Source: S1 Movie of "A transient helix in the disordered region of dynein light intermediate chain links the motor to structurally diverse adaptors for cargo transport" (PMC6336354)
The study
The authors ask how the C-terminal region of dynein's light intermediate chain contributes to cargo transport, using purified human proteins and genome-edited C. elegans. Axonal microtubules in touch receptor neurons have their plus ends toward the axonal tip, so dynein, a minus-end-directed motor, carries cargo toward the cell body.

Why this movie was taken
It compares early endosome transport in ALM touch receptor neurons of levamisole-paralysed L4 larvae. mKate2::RAB-5 marks early endosomes, shown dark on a light background. Four labelled axons are stacked, top to bottom: dli-1 wild type; Δ369-443 (whole C-terminal region of the light intermediate chain deleted); F392A/F393A; L396A/L397A (two phenylalanines or two leucines in that region changed to alanine). Each axon segment lies about 50 µm from the cell body, which is to the right; rightward is retrograde, leftward anterograde. Single confocal section every 0.2 s, for about 30 s; playback 30 frames per second. Scale bar 10 µm.

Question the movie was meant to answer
How do the labelled particles behave along the axon in each genotype, and do direction, speed, run length or pausing differ between genotypes?

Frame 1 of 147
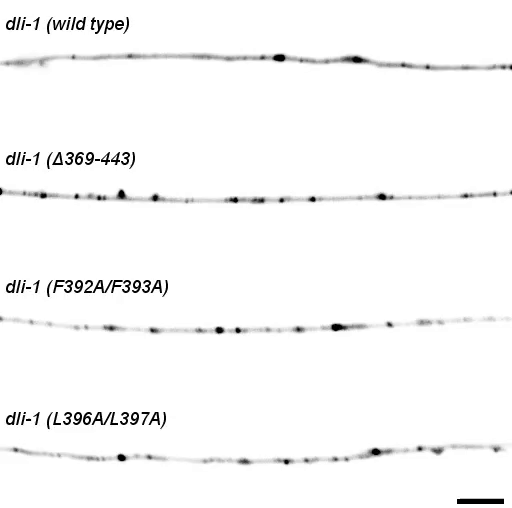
Each axon belongs to an ALM touch receptor neuron, a long process that moves early endosomes along its microtubules. Because plus ends point toward the axon tip, dynein carries endosomes back to the cell body while kinesins pull the other way. RAB-5, a small GTPase, sits on early endosome membranes, so mKate2::RAB-5 reports where they are. In other work, processive dynein transport requires dynactin and a cargo adaptor, and a short helix in the light intermediate chain's C-terminal region contacts several adaptors through hydrophobic residues. The three mutants test that link: one removes the whole region, and the others replace paired phenylalanines or leucines. If the contact matters, retrograde runs should become rarer, shorter or slower.

At this moment, the wild-type axon holds two large RAB-5 accumulations and a few small puncta over a fairly continuous faint signal, probably cytosolic RAB-5 plus unresolved vesicles. The mutant axons carry more distinct puncta, especially Δ369-443, where several sit in tight groups. That could mean endosomes linger when dynein is poorly coupled to them, but with one axon per genotype it could also be variation in expression or focus. A single frame cannot distinguish moving endosomes from parked ones, or reveal direction.

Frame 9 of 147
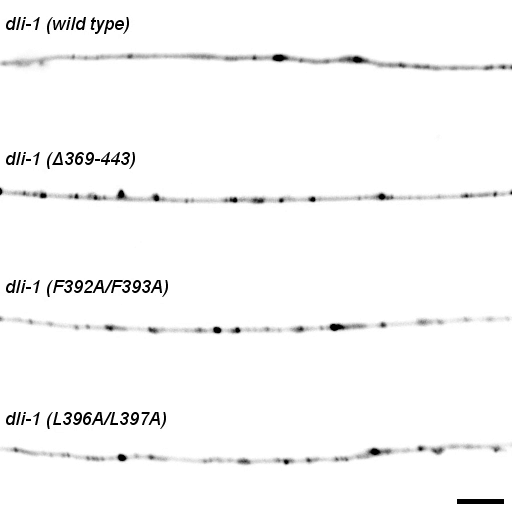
Over about 1.6 s, small early endosomes already move both ways, and not only in wild type. In the wild-type axon the two large accumulations stay parked, but a small punctum on the tip side of the nearer one travels about 1.7 µm toward the tip, and another near the cell-body end covers about 2.5 µm the same way. Anterograde movement along plus-end-out microtubules fits a kinesin.

In Δ369-443, faint signal lying just on the cell-body side of a parked tip-side punctum moves about 4 µm toward the cell body, roughly 2.5 µm/s, slowing as it nears the next parked punctum. Dynein is the likely motor, so loss of the whole C-terminal region does not stop every retrograde run in this axon. The bright puncta there hold their places.

In F392A/F393A, the small punctum on the cell-body side of the large accumulation advances steadily by about 1.5 µm toward the tip (0.9 µm/s) while its neighbours shift by 0.5 µm or less, so the axon is not simply sliding. In L396A/L397A the large puncta hold still while a few small ones edge toward the cell body, the farthest by nearly 2 µm. The interval is too short to compare how often runs occur.

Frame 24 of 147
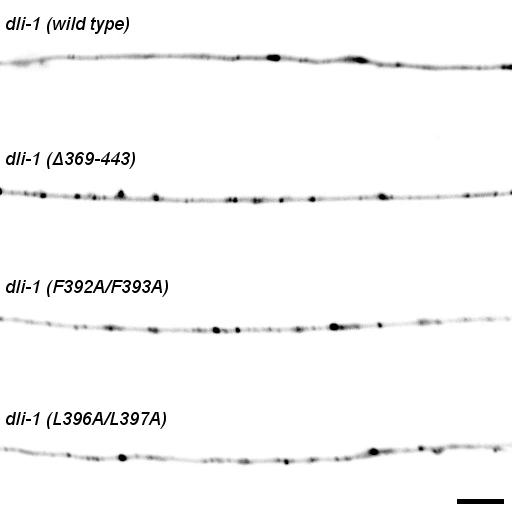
A wild-type early endosome farther toward the tip leaves its parking place and runs toward the cell body, covering about 3.7 µm in 3 s and dimming into a streak as it speeds up; dynein is probably carrying it. Other small wild-type puncta run about 3.4 and 5.5 µm toward the tip, so both directions operate in one axon. The large carriers are slower: the one nearer the tip creeps about 0.8 µm anterograde, and the one nearer the cell body first slips slightly tipward, then reverses, stretching and advancing about 1 µm toward the cell body. Their paths diverge, so whole-axon drift cannot explain this. The reversal suggests opposing motors on the same membrane, with dynein probably winning the second phase.

In F392A/F393A, the earlier anterograde endosome slows to about 0.25 µm/s, while a fainter part appears to run on ahead of it, almost 5 µm tipward. In L396A/L397A, a punctum spreads into a faint retrograde track of roughly 3 µm while another near the tip end runs about 2 µm anterograde. The large Δ369-443 and L396A/L397A puncta stay parked, so a cargo's size, and not only genotype, may decide whether it moves.

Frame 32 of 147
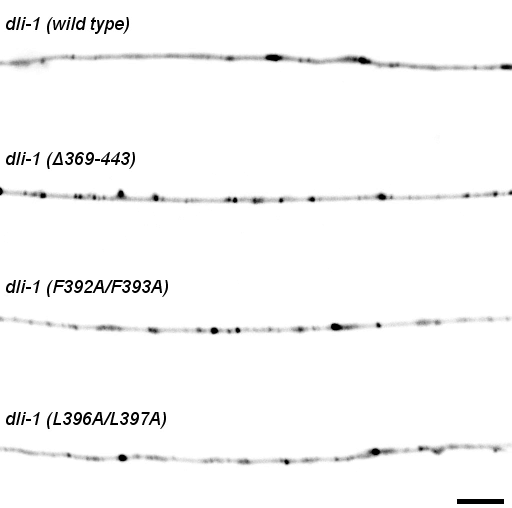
The small wild-type early endosome heading for the cell body is now in a fast run: its blurred streak covers about 4.6 µm in 1.6 s, close to 3 µm/s, without a visible stop. That is far quicker than the large carriers and fits processive dynein on a small cargo. The large carrier nearer the cell body also keeps going the same way, but its front gains only about 0.6 µm, leaving a faint tail, so the earlier reversal was not a brief wobble. Ahead of it, one small punctum becomes two about 1 µm apart, the new one on the tip side; fission or separation of touching vesicles would both explain that. The large carrier nearer the tip stalls.

In Δ369-443, one compact punctum toward the axon tip resolves into two, where the earlier retrograde signal had joined it; the cell-body-side part begins to edge on, while the large puncta go nowhere. In F392A/F393A, two tip-side puncta each move about 2 µm toward the tip, probably by kinesin, whereas the large ones shift by under 0.5 µm. In L396A/L397A, a mid-axon punctum that had crept toward the cell body turns and runs over 1 µm tipward.

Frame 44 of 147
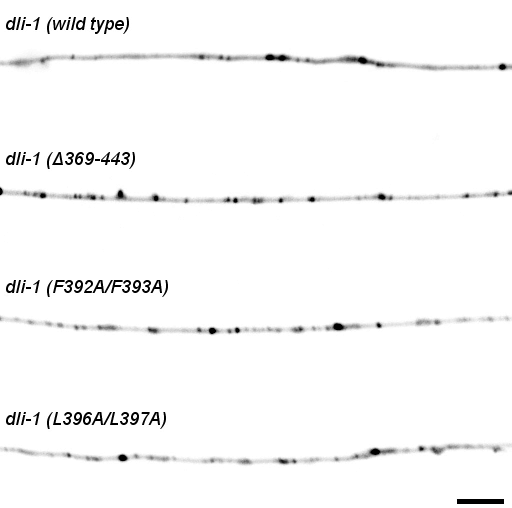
The fast wild-type early endosome completes its run toward the cell body, covering a further 7 µm before it stops and brightens into a compact punctum. It has come about 15 µm in under 7 s, probably carried by dynein. Meanwhile the large RAB-5 carrier nearer the tip pulls apart: its tip-side part stays anchored while the other extends about 1 µm toward the cell body, leaving two bright puncta about 2.7 µm apart. Dynein probably drew one part away while the other stayed tethered or held by kinesin. Endosome fission and separation of two touching endosomes look the same here. The other large carrier pauses, and the one at the cell-body end edges about 0.5-1 µm tipward.

Small endosomes move in every mutant too. In Δ369-443 one leaves a tip-side pair and travels almost 3 µm toward the cell body, so its retrograde transport persists. In F392A/F393A two tip-side puncta run 3-4 µm anterograde, while the large puncta shift by about half a micrometre. In L396A/L397A the turned punctum completes a run of about 4 µm tipward, and a brighter neighbour starts the same way. The large mutant puncta stay parked or nearly so.

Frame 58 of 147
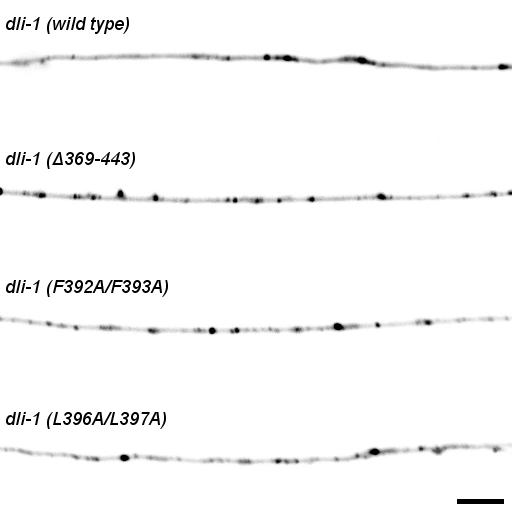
The two RAB-5 carriers that pulled apart in the wild-type axon keep separating, so the split has become sustained opposite travel. Over 2.8 s, the carrier nearer the cell body advances steadily by about 1.1 µm (0.4 µm/s). Its partner holds still for nearly 2 s, then slips about 0.5 µm toward the tip, widening the gap to over 4 µm. That late movement argues against a permanent tether; probably dynein pulls one carrier while kinesin now moves the other. A small punctum ahead of the retrograde carrier comes about 2 µm tipward and meets it. Farther toward the cell body another small endosome runs almost 5 µm anterograde, while the one that arrived by the fast retrograde run rests, then gives back over 1 µm.

In F392A/F393A, a tip-side endosome runs about 4.5 µm toward the tip, passing a stationary punctum. Near the cell body another travels nearly 2 µm tipward into a diffuse patch, so the compact punctum that appears there is an arrival. In L396A/L397A, a small endosome parked for several seconds starts toward the cell body and gains about 1.5 µm, while a brighter one runs about 2 µm tipward before turning. The main Δ369-443 puncta stay parked.

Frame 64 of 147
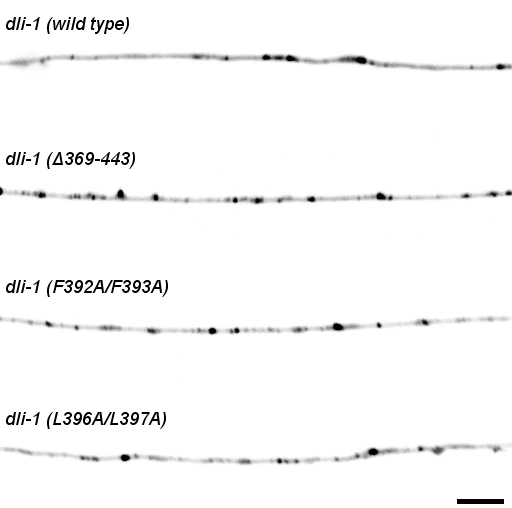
The wild-type early endosome carrier that split off slows, gaining about 0.4 µm toward the cell body in 1.2 s. The gap to its partner grows to about 5 µm, and the RAB-5 signal inside that gap behaves as its own unit: it comes away from the retrograde carrier and moves tipward. Kinesin has probably pulled off a small endosome or membrane fragment. The other large carrier stays paused, while the one at the cell-body end drifts about 0.3 µm anterograde.

In L396A/L397A, the small endosome that had started toward the cell body keeps going, covering about 1.5-2 µm at over 1 µm/s. This is a clear retrograde run, so changing these two leucines does not abolish dynein-directed movement in this axon; the large puncta shift by no more than about 0.3 µm. In F392A/F393A, the tip-side runner covers about 3 µm anterograde at 2.5 µm/s and meets a slower endosome that preceded it. The carrier that had just arrived near the cell body moves 0.6 µm tipward as one unit. In Δ369-443, a small tip-side punctum shifts almost 1 µm toward the cell body, and another becomes distinct beside a parked large one.

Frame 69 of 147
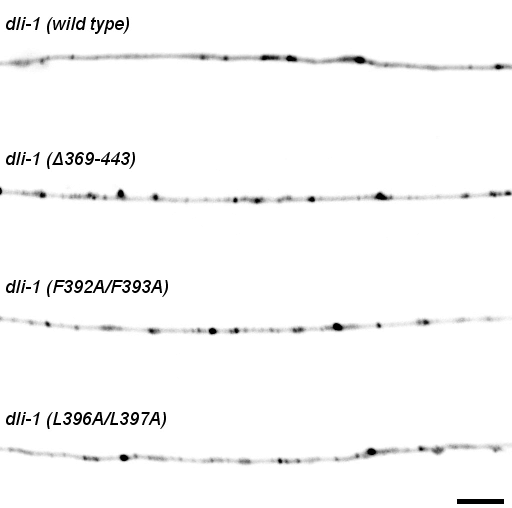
Between the two separated wild-type carriers, the fragment that came away from the cell-body-side one reaches the tip-side one, so the tip-side carrier now looks like a short row of RAB-5 signal. It has crossed the gap by about 2.5 µm in 1 s, probably on kinesin; whether it fuses or merely lies alongside is unresolved. The carrier it left slows almost to a stop. Farther toward the tip, the endosome that had made the fast retrograde run turns again and shifts about 1.3 µm toward the cell body while neighbouring puncta stay put, probably as dynein re-engages after a short tipward slip. The other large carrier and the one at the cell-body end slip about 0.3-0.4 µm toward the tip.

In L396A/L397A, the small endosome that ran toward the cell body stops against a stationary row, and the large puncta edge 0.2-0.5 µm tipward. In F392A/F393A, the endosomes that met near the tip stay together, and the carrier near the cell body holds. The small Δ369-443 punctum blends back into its parked neighbour.

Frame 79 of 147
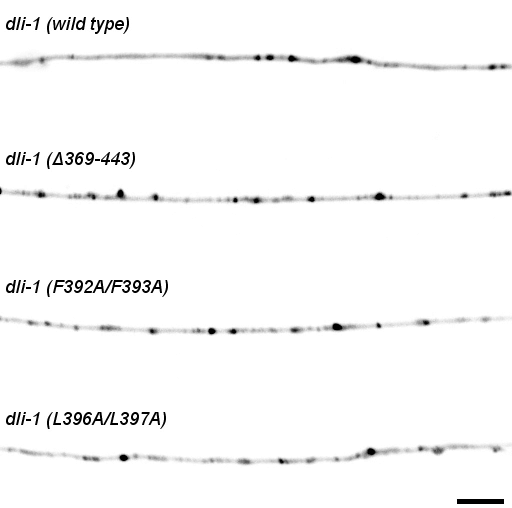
Plus-end-directed motors now have the advantage on the large wild-type carriers. The large RAB-5 carrier that once ran toward the cell body ends its long pause by slipping about 1 µm toward the tip, and a small punctum remains on its cell-body side. Kinesin probably moved it, though elastic recoil of the stretched membrane would look similar. The carrier at the cell-body end shifts about 1.3 µm tipward, revealing a second punctum beside it. The row between them resolves into two: the original tip-side carrier slips about 1.5 µm tipward and leaves behind the fragment it had met, so they overlapped or touched without lasting fusion. The small endosome that made the fast retrograde run slips briefly, then gains over 1 µm net toward the cell body.

In F392A/F393A, one endosome leaves the tip-side pair and runs about 3.5 µm anterograde to the next punctum, and a mid-axon one edges 0.6 µm tipward. In L396A/L397A, a mid-axon punctum makes a retrograde run of about 2.3 µm, peaking near 1.6 µm/s, so dynein-directed movement recurs there. The large Δ369-443 puncta stay parked while one small punctum starts to move tipward.

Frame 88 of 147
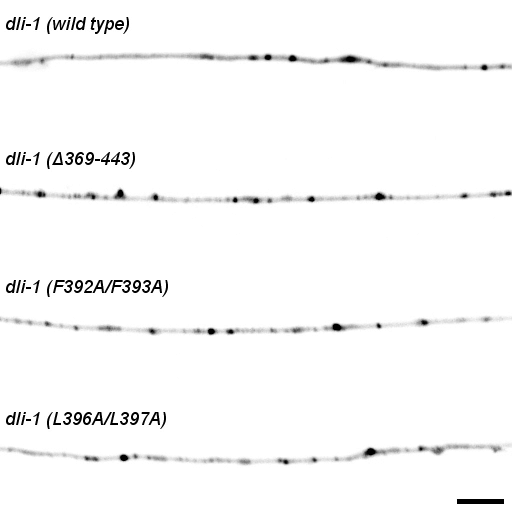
Plus-end-directed transport continues in the wild-type axon, probably driven by kinesin. The RAB-5 carrier at the cell-body end condenses as it leaves its stationary neighbour, covering about 1.7 µm toward the tip, mostly in the first 1.2 s, then slows. The large carrier slips another 1 µm tipward before stalling; this second, gradual displacement makes elastic recoil less likely than motor pulling. On the tip side, a small endosome runs more than 3 µm anterograde and crosses the one that had come retrograde, so endosomes can pass each other. The carrier that split off earlier stays paused, so the axon itself is not shifting. The outer tip-side carrier moves about 1 µm tipward while spreading and dimming.

In L396A/L397A, two mid-axon puncta each move about 1 µm toward the cell body, and a third covers almost 2 µm before it meets a large parked punctum. Slow dynein-directed movement therefore persists in this axon. In F392A/F393A, the tip-side runner continues almost 3 µm anterograde, and a mid-axon endosome covers about 1.7 µm the same way. In Δ369-443, the punctum that appears on the cell-body side of a parked one has come about 1.5 µm tipward and then stops.

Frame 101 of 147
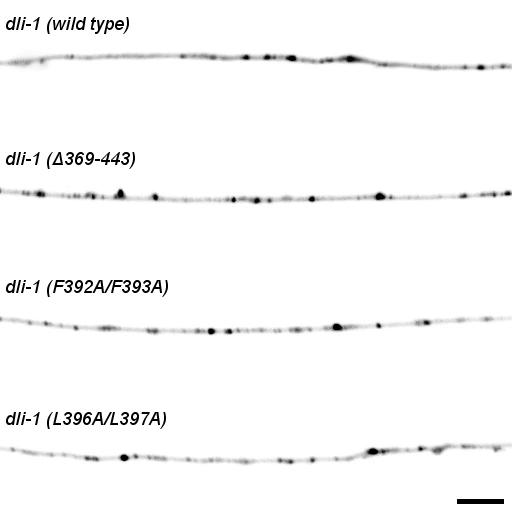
Wild-type early endosomes keep separating, mainly toward the axon tip, so kinesin probably still dominates here. The outer tip-side carrier condenses again and advances about 1.5 µm. Its two neighbours stay almost still, so it moves independently of the axon. Farther out, the small endosome that passed through a diffuse RAB-5 patch continues 4-5 µm tipward in 2.6 s, about 1.8 µm/s, while weaker signal stays behind. The large carrier stays parked, and the one at the cell-body end creeps about 0.9 µm tipward.

In L396A/L397A, a small mid-axon endosome separates from a stationary one and gains about 1 µm more toward the cell body, so its retrograde movement is sustained, though slow. A second starts the same way farther tipward and covers about 1.7 µm, and a punctum emerges on the cell-body side of the large parked one, probably the endosome that had reached it from the other side. Another gives back part of its earlier gain. In F392A/F393A, the tip-side runner leaves the field and two small mid-axon endosomes move 1.5-2 µm tipward. In Δ369-443, a small punctum near the cell body steps about 2 µm tipward. The main puncta in both axons stay near their positions.

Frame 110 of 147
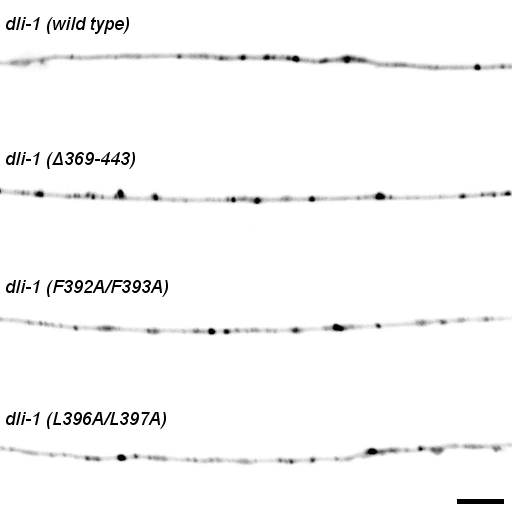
Retrograde transport restarts on several early endosomes. In wild type, a small one that had come tipward from the cell-body end turns and accelerates back, gaining about 2.6 µm and blurring into a streak, while the carrier that had split off and paused gains about 0.8 µm in the same direction before stalling. Dynein has probably re-engaged on both. The outer tip-side partner, the large RAB-5 carrier and the one at the cell-body end each slip 0.5-0.7 µm tipward, so each carrier is driven separately.

In F392A/F393A, the carrier near the cell body also departs: part of it leaves a residual patch, stretches into a streak and stops as a punctum about 3.5 µm nearer the cell body within 1.2 s, at roughly 3 µm/s. This mutant dynein can therefore still support a fast, short retrograde run. In L396A/L397A, the punctum that emerged from the large one moves about 2 µm toward the cell body and a mid-axon one about 1.5 µm; a large punctum slips 0.6 µm tipward. In Δ369-443, the small punctum that had stopped moves over 2 µm tipward and overlaps its parked neighbour, probably pulled by kinesin, so the stationary endosomes do not reflect blocked tracks.

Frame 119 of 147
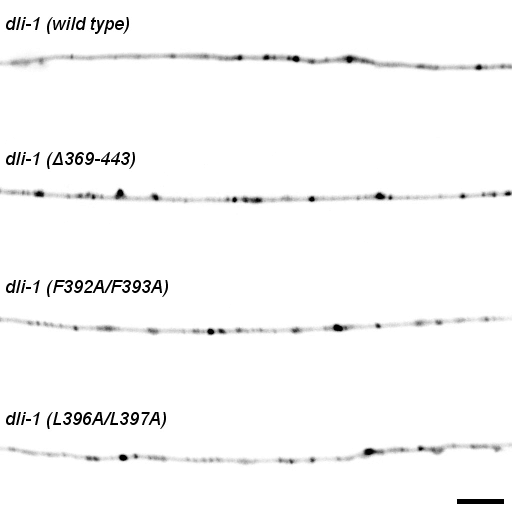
A small wild-type early endosome is in full retrograde run, covering about 5 µm toward the cell body in 1.8 s, close to 3 µm/s; dynein is probably pulling it with little opposition. The large RAB-5 carrier that had been slipping tipward also reverses and gains about 0.5 µm toward the cell body before stalling. Meanwhile the outer tip-side carrier slips 0.7 µm tipward and a faint patch between the carriers moves about 2.5 µm the same way, so opposing motors keep acting on separate cargoes.

In Δ369-443, the small punctum that had overlapped a parked one comes out on the other side and continues about 2.5 µm tipward, so they had passed without fusing. Near the tip another small punctum leaves its neighbour late and gains about 1 µm toward the cell body. The large puncta stay parked.

In L396A/L397A, the small endosome on the cell-body side of the large punctum gains about 2 µm more toward the cell body, and a mid-axon one covers a similar distance, so retrograde runs there outlast a single step. The two large puncta shift about 0.5 µm in opposite directions. In F392A/F393A, the punctum that made the fast retrograde run slips up to 1 µm tipward, and a mid-axon one shifts about 1 µm tipward.

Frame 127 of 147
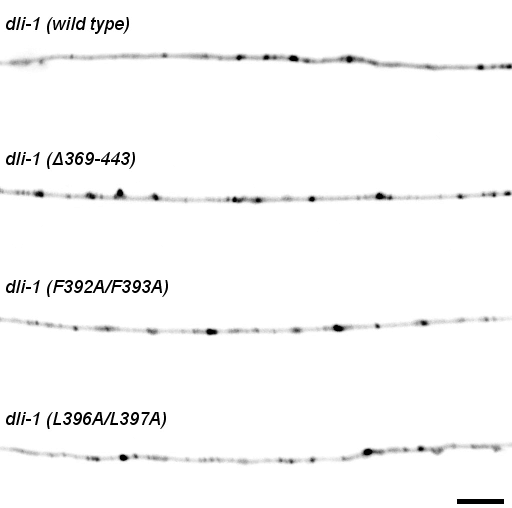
In the F392A/F393A axon, two groups of early endosomes near the cell body come together, mainly through plus-end-directed movement. The punctum that had made the fast retrograde run travels about 3 µm back toward the tip in 1.4 s, probably pulled by kinesin. The diffuse patch it had left shifts about 1 µm toward the cell body, and the two condense into one RAB-5 carrier, so the retrograde gain is lost. Whether they fuse or only overlap cannot be resolved. A small mid-axon punctum also closes onto its larger parked neighbour.

In wild type, the small retrograde runner slows and stops after a further 2 µm or so, about 12 µm from where it turned. The split-off carrier slips about 0.6 µm tipward, while the one at the cell-body end reverses by about 0.4 µm toward the cell body. Fresh RAB-5 signal appears beyond it, probably an arriving endosome.

In Δ369-443, the small tipward runner reaches the next parked punctum after about 7 µm in all, and the cluster it left condenses again. Near the tip, the small endosome that had left its neighbour travels more than 2 µm toward the cell body at about 1.4 µm/s into a parked group, so a retrograde run is under way without the C-terminal region. The large L396A/L397A puncta barely change.

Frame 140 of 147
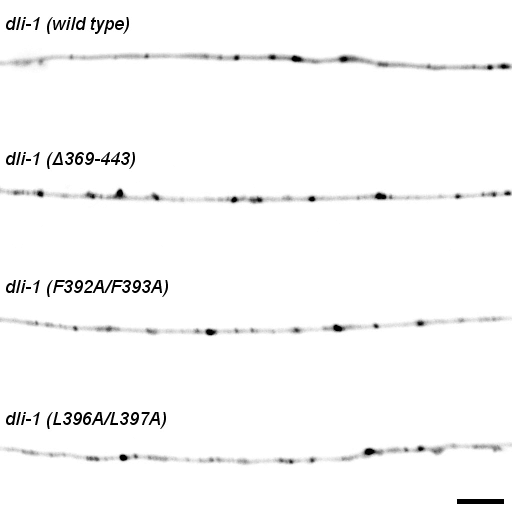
Retrograde transport regains ground in the wild-type axon, probably as dynein wins on several early endosomes. The RAB-5 carrier near the cell-body end advances about 2 µm toward the cell body over 2.6 s (roughly 0.75 µm/s), while the newly arrived signal beyond it shifts over 1 µm tipward, so the two converge. In the mid-axon group, a smaller punctum spreads as it moves about 1.5-2 µm toward its larger cell-body-side neighbour, then recondenses slightly tipward. The large carrier holds for nearly 2 s, then slips over 1 µm tipward, probably by kinesin. Farther tipward, the small anterograde endosome continues nearly 4 µm closer to the tip.

In Δ369-443 the small retrograde endosome crosses the parked group, reappears beyond it and travels on toward the next large punctum, gaining roughly 4 µm, while another tip-side endosome runs about 4 µm the opposite way. Large puncta there stay parked, so the contrast lies between large and small cargoes as well as between genotypes. In F392A/F393A, a small endosome runs almost 3 µm tipward into the large mid-axon punctum, and the recently joined carrier shifts about 0.6 µm tipward as one unit. The large L396A/L397A puncta move by 0.5 µm or less.

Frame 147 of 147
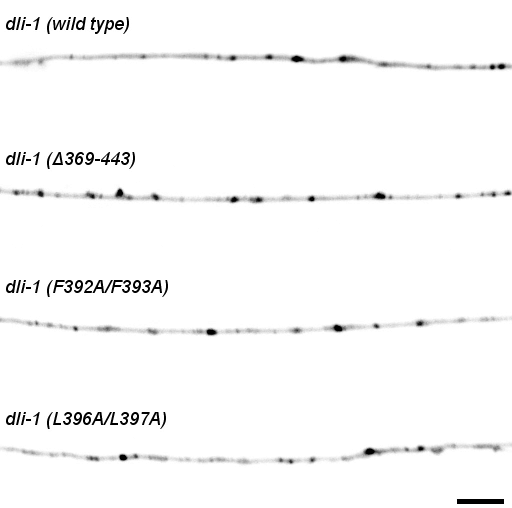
In the last 1.4 s, the wild-type early endosomes keep moving while the large mutant ones stay parked. Three wild-type puncta on the tip side slip 0.6-0.9 µm toward the tip, much of it late. Fainter puncta lying between them stay still, so separate kinesin-driven steps explain this better than local sliding of the axon. At the cell-body end, two RAB-5 carriers converge by about 0.5 µm each, probably through opposing motors, but remain distinct. A faint endosome also runs several micrometres toward the cell body.

In F392A/F393A, faint signal leaves a small punctum near the cell body and travels roughly 3 µm further retrograde, while two small mid-axon puncta fade into diffuse signal. In Δ369-443, a small punctum emerges on the cell-body side of a large parked one, probably the retrograde endosome passing it. The large L396A/L397A puncta barely change.

Across the movie, the longest retrograde runs of well-resolved endosomes, 12-15 µm, occur in wild type. Retrograde runs still occur in all three mutants, shorter or fewer in Δ369-443 and F392A/F393A, and repeated but slower in L396A/L397A. Anterograde runs persist in every axon. This is compatible with weakened dynein coupling, but one axon per genotype cannot establish rates or rank the mutants.

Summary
ALM axons move RAB-5 endosomes with kinesin toward the axon tip and dynein toward the cell body, and two populations behave differently: small endosomes make long, fast runs, while large accumulations creep or stay parked. In wild type, one small endosome ran about 15 µm toward the cell body (2-8.5 s, mostly near 3 µm/s, with a peak around 4), and another turned and ran about 12 µm (20-25 s). Others ran 15 µm or more toward the tip. A large carrier split at 7-9 s: one part travelled slowly retrograde, paused and restarted near 20-22 s; the other ended about 10 µm tipward. A fragment left the retrograde part at about 12 s and crossed back tipward to meet its former partner. The carrier at the cell-body end moved about 5 µm tipward, then about 3 µm retrograde (24-29 s).

Large mutant puncta moved 2 µm or less in 29 s, but their small neighbours did run. Δ369-443 showed retrograde runs of about 4 µm (0-2 s), 3 µm (6-9 s) and at least 7 µm (23-28 s). F392A/F393A was dominated by tipward runs, the longest over 20 µm, with one resolved retrograde run of 3.5 µm that was soon reversed. L396A/L397A showed repeated retrograde runs of 2-5 µm, and one, interrupted where it passed a large punctum, of about 10 µm.

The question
This movie answers partly. All four axons show both directions, with pauses and reversals. Wild type has the longest and fastest resolved retrograde runs (frames 9-43 and 98-127). Retrograde movement is not absent from any mutant: Δ369-443 (frames 1-12, 32-44, 116-140), F392A/F393A (frames 102-108, about 3 µm/s) and L396A/L397A (frames 53-66, 69-85, 79-123, 90-119). The L396A/L397A runs peak at about 1.5-2 µm/s, slower than the wild-type ones. Resolved retrograde runs look fewer or shorter in Δ369-443 and F392A/F393A than in wild type, whereas tipward runs of several micrometres persist in both. This is compatible with the C-terminal region helping dynein sustain runs; in other work the same helix binds several adaptors and is needed for processive motility (PMC5841405). One 29 s segment per genotype cannot establish frequency, speed, run length or pausing differences, or rank the mutants, and crossing or faint endosomes leave some runs unresolved.

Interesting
1. Large mutant endosomes barely move in either direction although small ones pass them, especially in Δ369-443 (frames 101-147). They may be tethered, too large to move, or depend on both motors, since opposite motors can be codependent (PMC11996680). The contrast is clear, its cause is not. Tracking many axons by endosome size, with an unrelated kinesin cargo as a control, would separate these.

2. A wild-type carrier pulls apart, and a fragment of the retrograde part then returns tipward to meet the other part and separates again (frames 32-79). Opposing motors may drive fission, or several touching endosomes may exchange places. Super-resolution imaging with a second membrane marker, or correlative electron microscopy, could tell.

3. Retrograde runs survive without the C-terminal region. Dynein may keep an adaptor contact elsewhere, or these endosomes may be moved by other means, such as riding on another organelle. High confidence in the movement, low in the cause. Imaging RAB-5 together with tagged dynein or an adaptor in Δ369-443, and acute dynein loss, would test this.

